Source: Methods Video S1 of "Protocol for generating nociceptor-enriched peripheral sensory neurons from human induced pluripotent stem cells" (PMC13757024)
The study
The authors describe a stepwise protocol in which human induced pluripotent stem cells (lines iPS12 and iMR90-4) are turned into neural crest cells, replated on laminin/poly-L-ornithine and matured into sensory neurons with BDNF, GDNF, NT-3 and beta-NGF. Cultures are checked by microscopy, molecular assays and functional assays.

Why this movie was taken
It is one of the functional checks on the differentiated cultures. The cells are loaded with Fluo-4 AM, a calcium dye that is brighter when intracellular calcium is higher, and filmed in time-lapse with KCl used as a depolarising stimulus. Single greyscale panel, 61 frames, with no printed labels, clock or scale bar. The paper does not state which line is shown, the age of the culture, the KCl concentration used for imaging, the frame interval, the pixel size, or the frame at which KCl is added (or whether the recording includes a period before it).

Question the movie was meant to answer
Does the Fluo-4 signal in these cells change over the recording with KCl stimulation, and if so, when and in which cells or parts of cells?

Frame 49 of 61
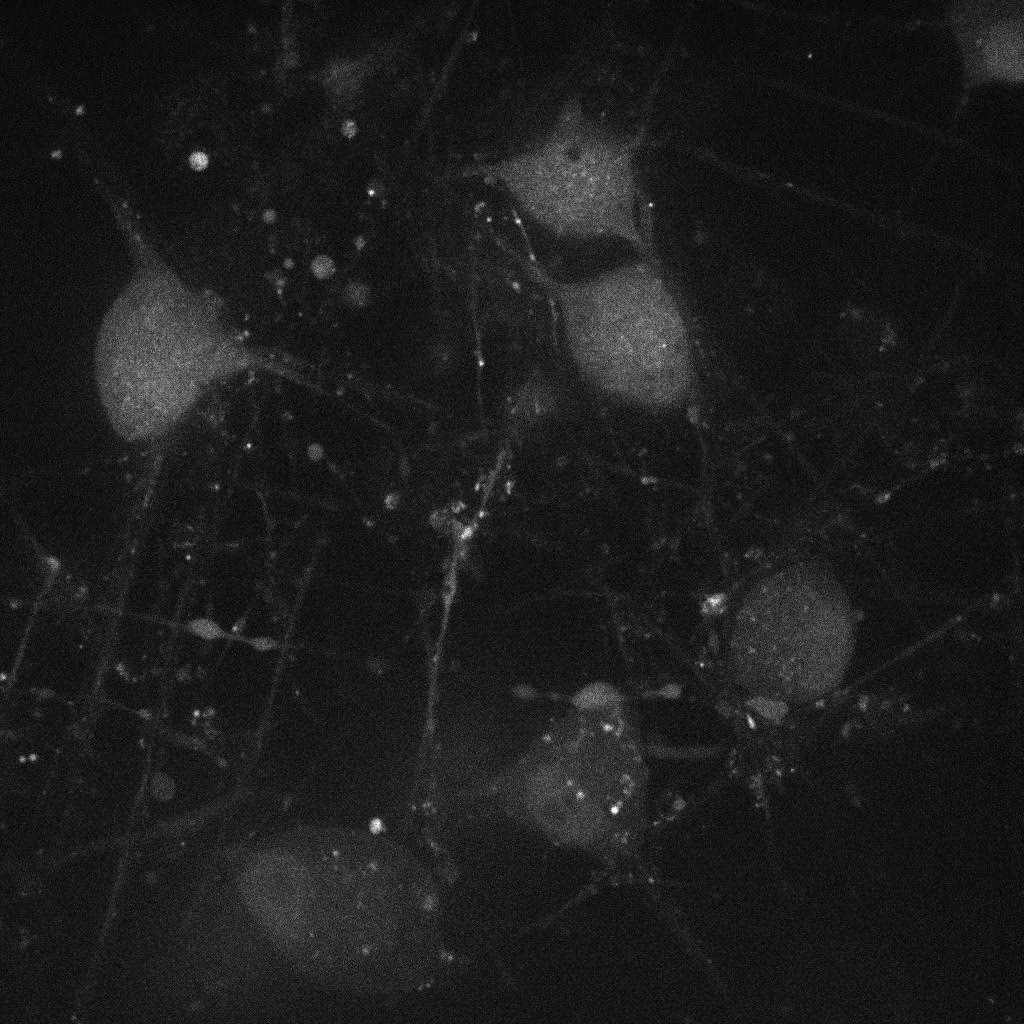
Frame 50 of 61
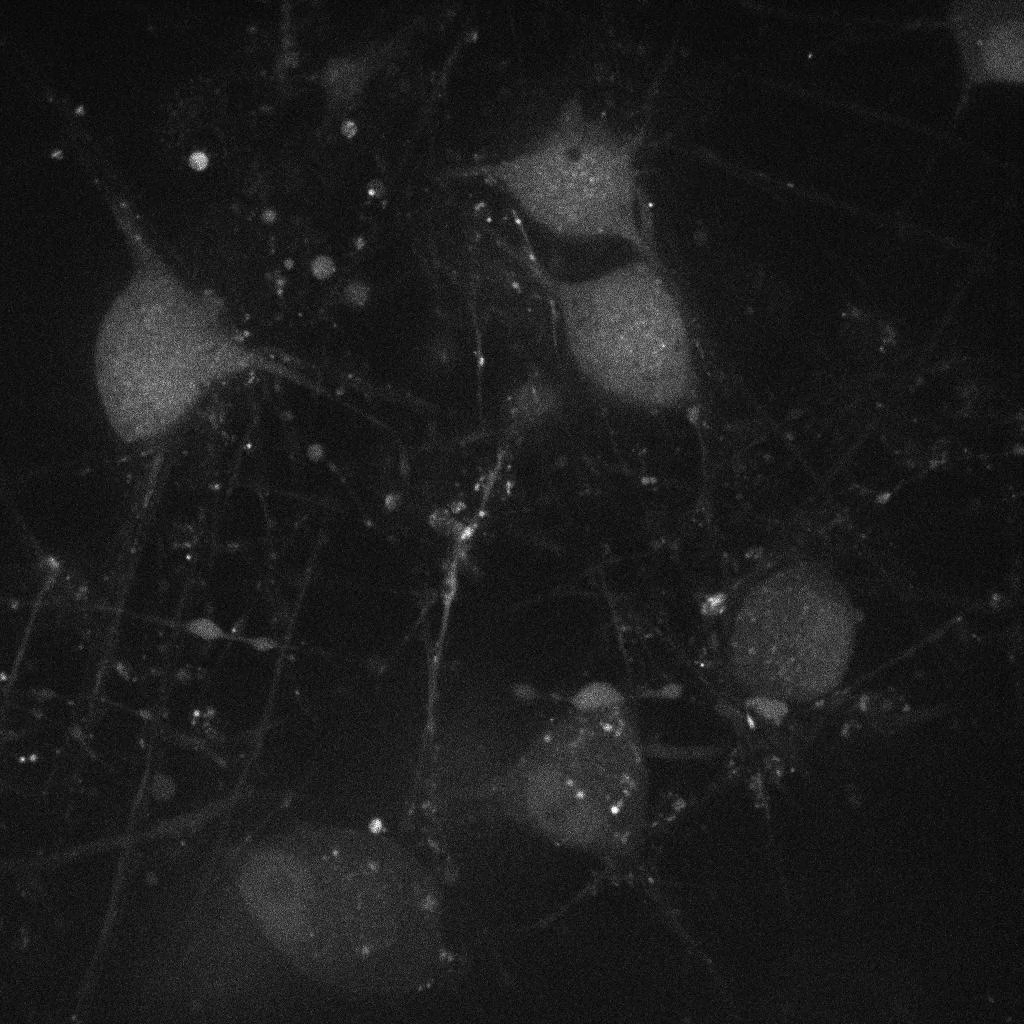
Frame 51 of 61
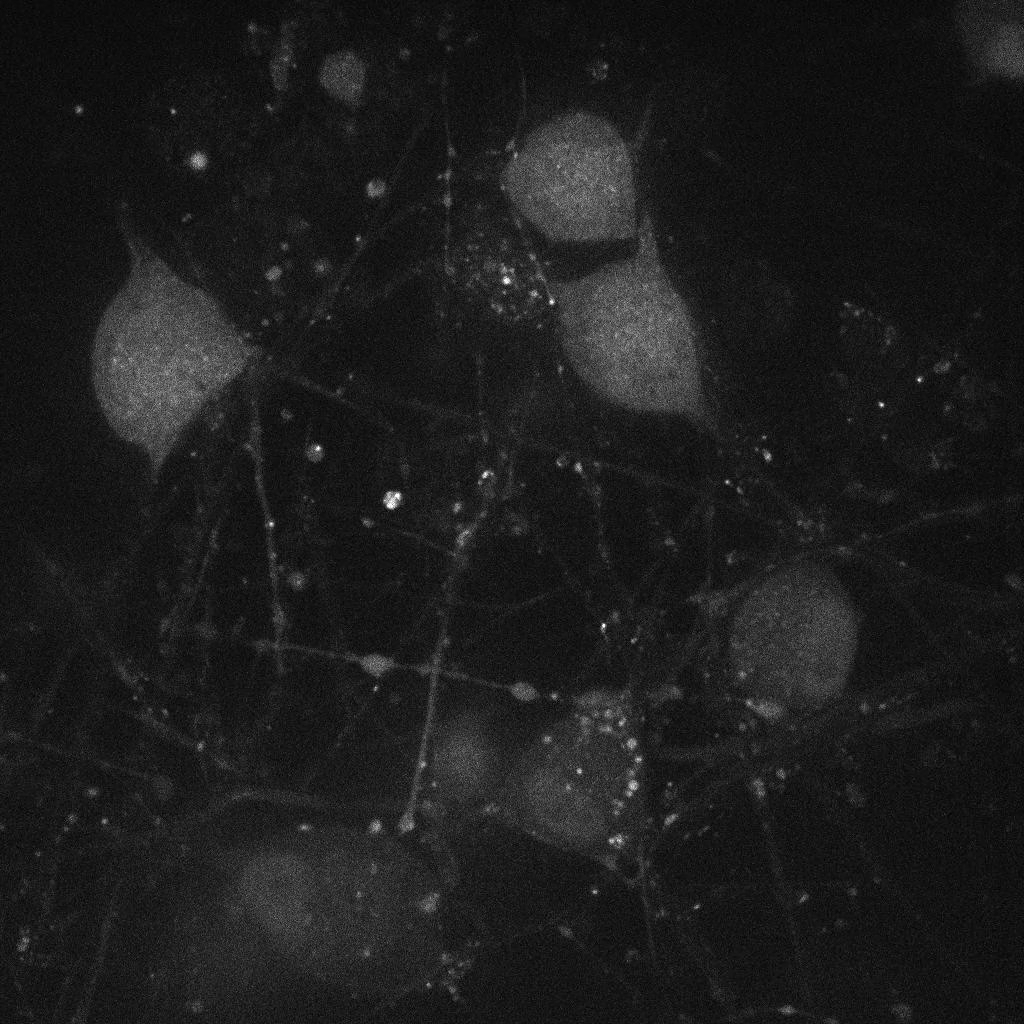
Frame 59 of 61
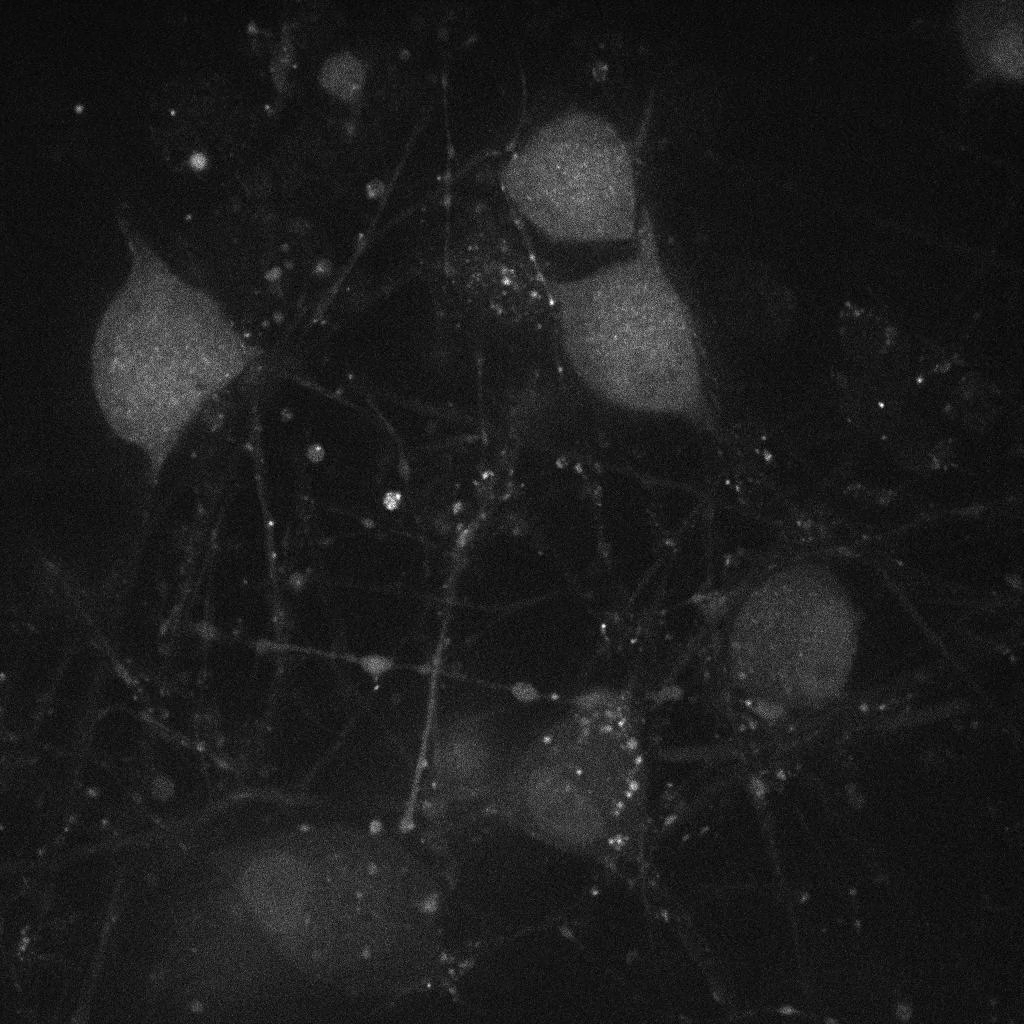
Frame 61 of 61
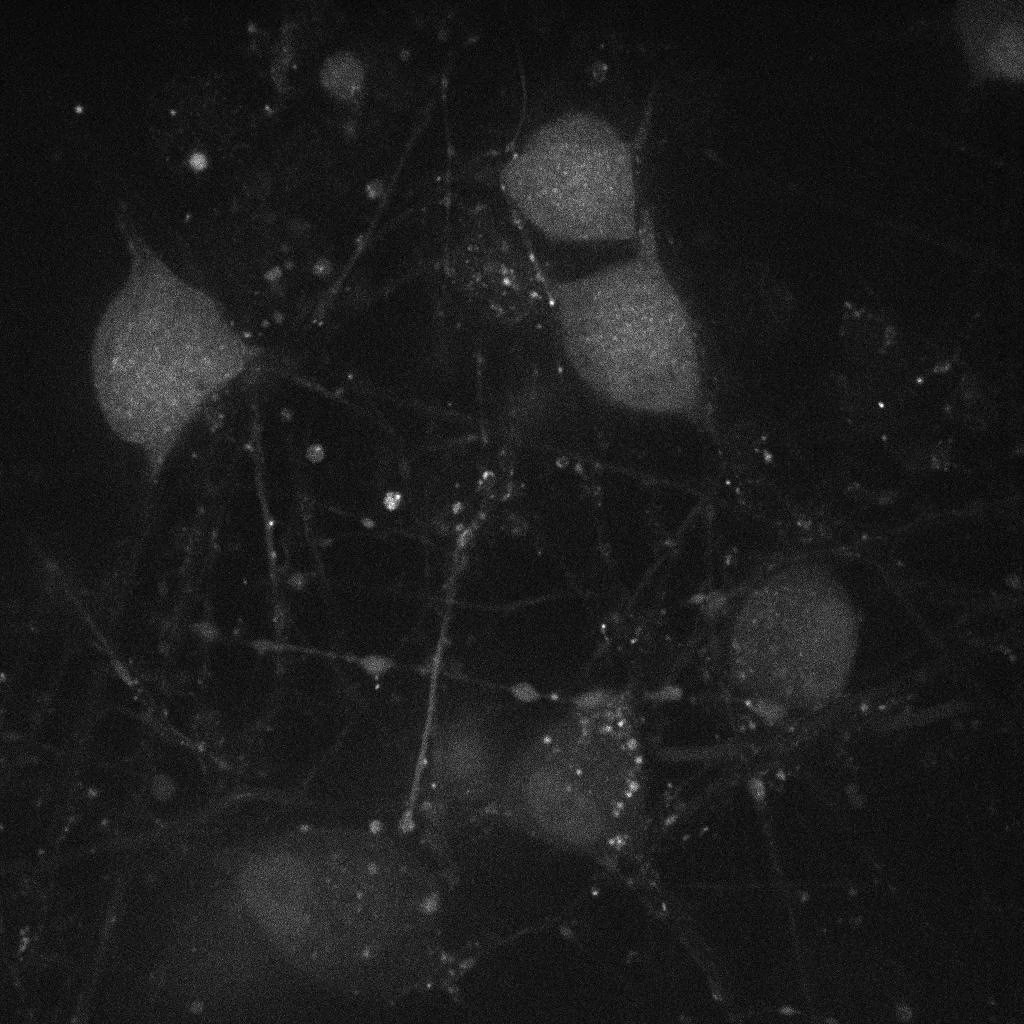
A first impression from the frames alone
Depth resets between frames 50 and 51 while the small lateral drift carries on, and the same focal drift then restarts. Seen: at frame 51 the network returns to its early depth, but landmarks stay slightly displaced along the same lateral direction in which they had crept since frame 1. They do not return to their frame-1 position. Frames 52-61 then pass through much the same sequence of structures as frames 2 to about 13. Inference: a purely axial reset without a lateral kick fits refocusing, or a second recording joined on, better than a dish knocked by pipetting. Frames 51-61 could be a separate post-KCl segment, but nothing shown proves it. If so, the only calcium response time available is after the break, and its first moments may not have been filmed. This affects what the apparent lack of response means.

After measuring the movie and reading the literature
Calcium movie was refocused near frame 50
A movie said to show nerve cells responding to potassium drifts slowly through depth, jumps back near its early depth once between frames 50 and 51 and drifts again, so its one abrupt change is mostly focus, and no clear rise is seen in the seven cell bodies measured.

The cause of this break and the moment of KCl addition cannot be tested: there are no timestamps, focus logs or other movies. What can be seen is one event in one recording.

From frame 1 to 50 the view slides in depth; correlation with frame 1 falls smoothly to 0.475. Between frames 50 and 51, the only broken pair of 60, the early axons and beads return. Frame 51 matches early frames at about 0.90 once registered.

Sideways creep is not undone. The field moves along +y at about 0.06 px per frame before and after, and sits 3.7 px from its start at frame 51. So these are later images at an earlier depth, not copies. The first reader's account needs three limits. Depth returns to about frame 8, and frames 51-61 replay about 8-15 at 0.78 pace, where four placebo windows give 0.95-1.11. There is a small step of 0.35-0.6 px along the drift. Local depths are uneven, from 1 to 13 over nine blocks, so a purely axial move is not shown.

Refocusing, or restarting after refocusing, explains most of this. A hard knock fits less well, and a z-stack would not keep sideways position tied to frame number. That is inference.

Two beads that faded with depth recover, one to 0.94 and one to 0.71 of early values; the lobed body (0.69) and the upper-right soma (0.83) do not. Ten of ten soma and nucleus regions, from seven cells, stay below their own early maximum after the break. The largest three somata have dimmed 7-9%, so smaller rises could be hidden. Against extrapolation, seven of ten regions are negative, two are within 0.6% above, and one soma is 5.3% above, probably because it regained area on refocusing.

One observation goes the other way. A thin process at upper left is brighter at frames 51-56 than before (14.8 against an earlier maximum of 12.1) and fades to 10.1 by the end. A wider box barely exceeds its earlier maximum, and the process changed shape. It is one structure from a search of 886 blocks and cannot establish a response, but it is not excluded.

The paper's text claims 'a clear intracellular calcium response' but gives no imaging method, timing or trace, and the supplement holds only blots. I found no clear cell-body response in these frames; one may lie before filming, in a gap or between frames. Drift and stage jumps are ordinary. This is a caution about one movie, not new biology.

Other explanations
1. Dish disturbed by pipetting or KCl addition, 10%. For: small lateral step, uneven local depth, one process bright then fading after the break. Against: the step is under 1 px, along the existing drift, and depth lands near the start. Not tested: when KCl was added.
2. A 50-slice z-stack, then part of another, 4%. For: 50 + 11 frames. Against: second pass starts at about slice 8 at 0.78 pace; y follows frame number instead of resetting with depth.
3. Reordered or copied early frames, <1%. Against: no duplicates; 3.2-3.7 px offset and lasting dimming.
4. A calcium or swelling response as the cause of the whole-field change, 3%. Against: other structures come into view, signs are mixed, 10 of 10 soma/nucleus regions are below their early maximum. For: the one process above.
5. Automatic focus recall (inside the best explanation). Against a precise lock: return to about frame 8 and no correction during frames 1-50.

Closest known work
Nearest: PMC10022679 (Fast4DReg; opened at passages). Same: axial and lateral drift, named thermal cause, abrupt stage jumps. Differs: 3D data and a correction tool.
PMC7318612 (opened at passages): axial shifts cause false intensity changes in small structures in calcium imaging; same consequence as the beads here, but in behaving mice.
PMC5943362 (opened at passages): thermal drift requires refocusing; yeast, bright field.
PMC13385448 (opened at passages): iPSC nociceptors, Fura-2, with a stated 30 s baseline and 50 mM KCl; a documented protocol for comparison.
Left as new: only that this one movie has this break; no new biology.

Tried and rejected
Direct shift across 50->51 was not used (tile CI -0.42 to 1.42 px). Single-spot centroids were discarded because the spots change shape with depth (residuals +0.43, -0.46, -2.95, -3.55 px). A bleaching-based gap estimate failed because intensity is depth-dependent. Tilt: no plane in block depths, but uneven values. Transient search: scattered small events throughout frames 5-52, listing truncated before the counts and injected test, so no claim is made from it. Pre-break rises (bead 1 x1.20 at frame 15, bead 2 x1.31 at 14, lobed body x1.51 at 44, upper-right soma x1.08 at 31) are not matched at replayed depth; focus and calcium cannot be separated there. The other blocks flagged include a lower-left neurite, a left edge beside the right soma and granules: 3 of the 8 blocks over 5% stay below their own whole pre-break maximum. A check gave no output; rerun as a check.

